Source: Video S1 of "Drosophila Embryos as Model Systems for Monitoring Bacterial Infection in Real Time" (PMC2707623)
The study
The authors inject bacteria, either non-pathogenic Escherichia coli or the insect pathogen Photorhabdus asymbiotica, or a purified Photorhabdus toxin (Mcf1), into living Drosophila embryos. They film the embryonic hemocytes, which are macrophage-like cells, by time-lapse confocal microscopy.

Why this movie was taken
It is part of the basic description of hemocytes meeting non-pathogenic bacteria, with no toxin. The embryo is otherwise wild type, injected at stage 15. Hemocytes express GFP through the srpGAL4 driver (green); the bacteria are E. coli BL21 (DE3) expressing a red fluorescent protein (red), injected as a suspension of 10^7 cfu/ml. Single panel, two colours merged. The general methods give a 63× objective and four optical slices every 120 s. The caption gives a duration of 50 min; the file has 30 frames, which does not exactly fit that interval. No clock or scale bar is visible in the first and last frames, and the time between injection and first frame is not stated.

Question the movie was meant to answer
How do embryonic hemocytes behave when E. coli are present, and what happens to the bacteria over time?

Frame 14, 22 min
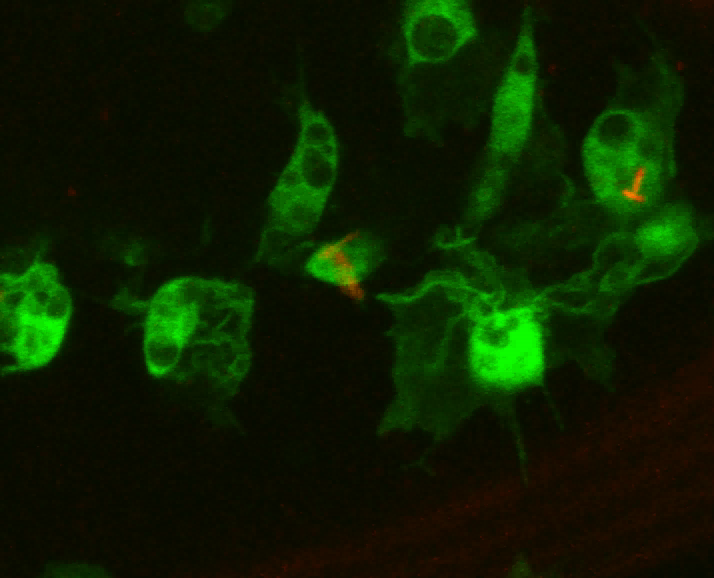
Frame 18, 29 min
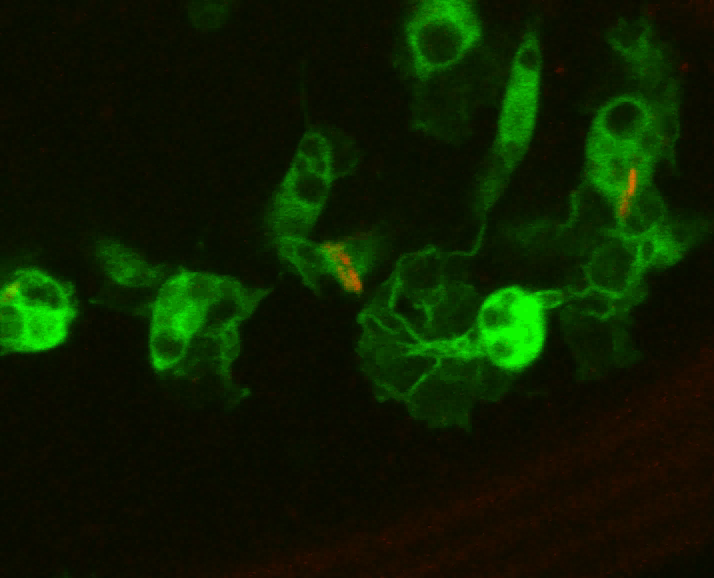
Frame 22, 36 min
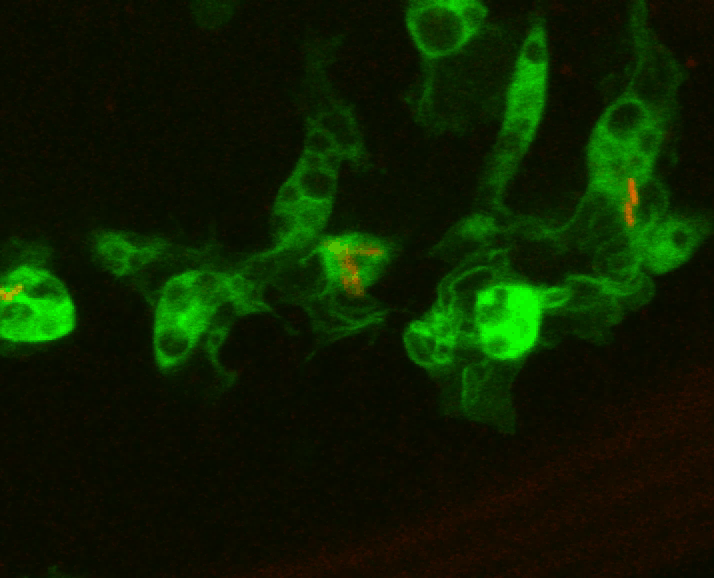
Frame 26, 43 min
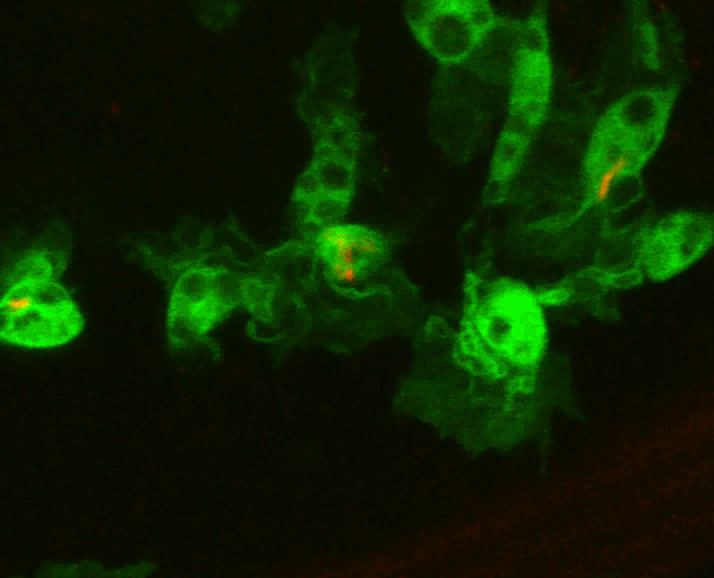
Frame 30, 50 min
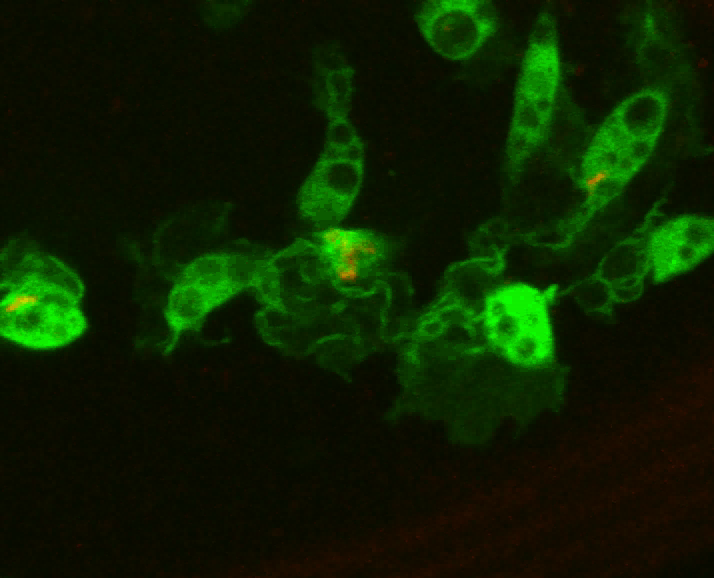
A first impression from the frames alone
Long GFP-rich ribs buckle, curl into closed loops and are folded against the cell body without breaking up. Frames: straight branched ribs converge on a stalk at 29 min, bend at 31 min, form a looped knot by 33-34 min and are packed against the body by 38-40 min. A separate smooth lamella persists on another side, so the collapse is local. Knowledge: colliding hemocytes align microtubule bundles along a shared actin fibre and then recoil (PMC4398973). Inference: bending into tight loops while staying continuous suits flexible microtubule bundles pushed in by retrograde flow better than stiff actin bundles, which would be expected to shorten or snap. Folded membrane edges are a serious alternative, because GFP here is not a cytoskeletal label. The tip was already retreating at 29 min, so contact may not be the trigger.

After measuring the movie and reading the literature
Retracting fly immune-cell fan crumples into bright folds
As one fly embryo macrophage pulls in part of its thin spread edge, bright ridges there crowd into loops against the cell body, which most resembles ordinary crumpling of a retracting sheet and gives no direct evidence for bending microtubule cables.

Two tests the original claim needs are missing or undecided. No microtubule or actin label exists in this movie, and rib length cannot be shown to be kept. In simulated fans of matching area, full retention gives more than was observed and half retention less, and edges add false length. No strand can be followed between frames 18 and 19. So 'without breaking up' and the microtubule inference are not supported.

What is seen is one fan collapsing. The brightest hemocyte spreads a lamella toward the bacteria-bearing neighbour, then withdraws that side while a smooth sheet persists below. Straight ridges at frames 16-17 become a branched fan at 18, a thick curved rim at 19, a looped knot at 20-22 and a mass on the body at 23-25. Between frames 18 and 24 fan area falls 79%, ridge length 61% and integrated GFP 60%, while ridge density nearly doubles and ridges brighten. The detector finds 0-11 px on smooth lamella, and there are no repeated frames or notable saturation.

The likeliest cause is ordinary crumpling of a retracting sheet, about 80%. The line carries UAS-GFP, whereas actin was imaged with moesin lines, and hemocyte microtubules need a reporter such as tau-GFP. By inference, soluble GFP is bright where cytoplasm is thick, as in folds and rolled edges. The fan's border turning into the bright rim fits this. By eye, 3 cells in 2 movies behave so: this one, a left neighbour with no contact seen in the crop, and one in Video S8. That last cell is dynamin-mutant and toxin-exposed, so not a matched repeat. Video S5 is suggestive, S2 unresolved, and the frozen cells of S4 show none in the frames viewed. Retracting fans were not all counted.

Several points go against a pure fold. Straight ridges exist before the collapse and could hold actin or microtubule cores. GFP leaves the measured fan. A review notes that microtubule drugs can inhibit ruffling.

Contact is unlikely as the trigger in this event, since the tip retreats at 17-18 and the captor's new lamella meets it at about 19-21. Recoil after collision is known in these cells and could contribute.

Figure 1 and the passages read report capture of bacteria, with no folding. The nearest paper opened describes ruffles collapsing into bright compact folds in cultured cells. What remains new is only an example in a living embryo.

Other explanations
1) Microtubule bundles bent by retrograde flow: about 6% as main cause. For: hemocytes align microtubules during collisions (PMC4398973); a core in the stalk at frame 18 is not excluded; length retention is not excluded. Against: soluble GFP does not label microtubules; multiple closed rings and an outer rim suit sheet edges better; length conservation not shown.
2) Actin bundles buckling inside ridges: about 10%. For: bundled actin is known in hemocyte lamellae (PMC6432709 abstract); S4, with GFP-moesin, shows straight actin ribs; straight ridges precede the collapse. Against: no actin label here. The premise that stiff actin would snap or shorten is untested.
3) Contact-triggered recoil: about 15% as a contributor, compatible with folding. For: colliding hemocytes retract lamellae at 2-3 times free speed. Against: retreat starts at 17-18, before visible alignment at 19-21. One event; contact out of plane not excluded.
4) Macropinocytic cups: about 3%. For: rings with dim centres; hemocytes form macropinosomes from ruffles. Against: no fluid tracer, no sealed vesicle followed.
5) Acquisition artefact: about 1%.

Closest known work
Nearest: PMC8042924 (passages opened): ruffle folds buckle, fold over and collapse to bright compact structures when contraction dominates; no microtubules entering dorsal ruffles, nocodazole without effect. Same: sheet crumpling to a bright mass. Differs: optogenetic cultured RPE1 cells. Left as new: only an example in embryo macrophages in vivo.
PMC11507850 (passages opened): review; linear ruffles fold backward and wave toward the cell centre. Against my reading it also says microtubule drugs can inhibit ruffling.
PMC4398973 (passages opened): hemocyte collision, actin fibre, microtubule alignment, fast lamellar retraction. Same cells; no looped ridges in passages read.
PMC5962816 (passages opened): srp-Gal4;UAS-GFP embryonic hemocytes ruffle and form macropinosomes after an ATP analogue; differs in stimulus and end point.
PMC2830251 (passages opened): tau-GFP for hemocyte microtubules, GMA for actin.
PMC12752515 (passages opened): retracting lamellipodial ruffles in cancer cells. PMC9201722 (passages opened): actin-rich ruffles in cultured hemocytes. PMC6432709 (opened, search terms matched nothing; abstract only).

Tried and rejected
Automatic fan region included the captor's lamella and smooth lamella, so hand polygons were used. The square-root scaling of length looked like proof of shortening, but the synthetic control showed crowded ridges are lost and edges counted, so neither retention nor disassembly is claimed. Contact as trigger was checked in two-colour crops and not supported in this one event. S2 lacked resolution; S5 showed rings and a folded strand but too saturated to count. Not done: blinded polygons, quantifying the left cell or S8, a census of all retracting fans.

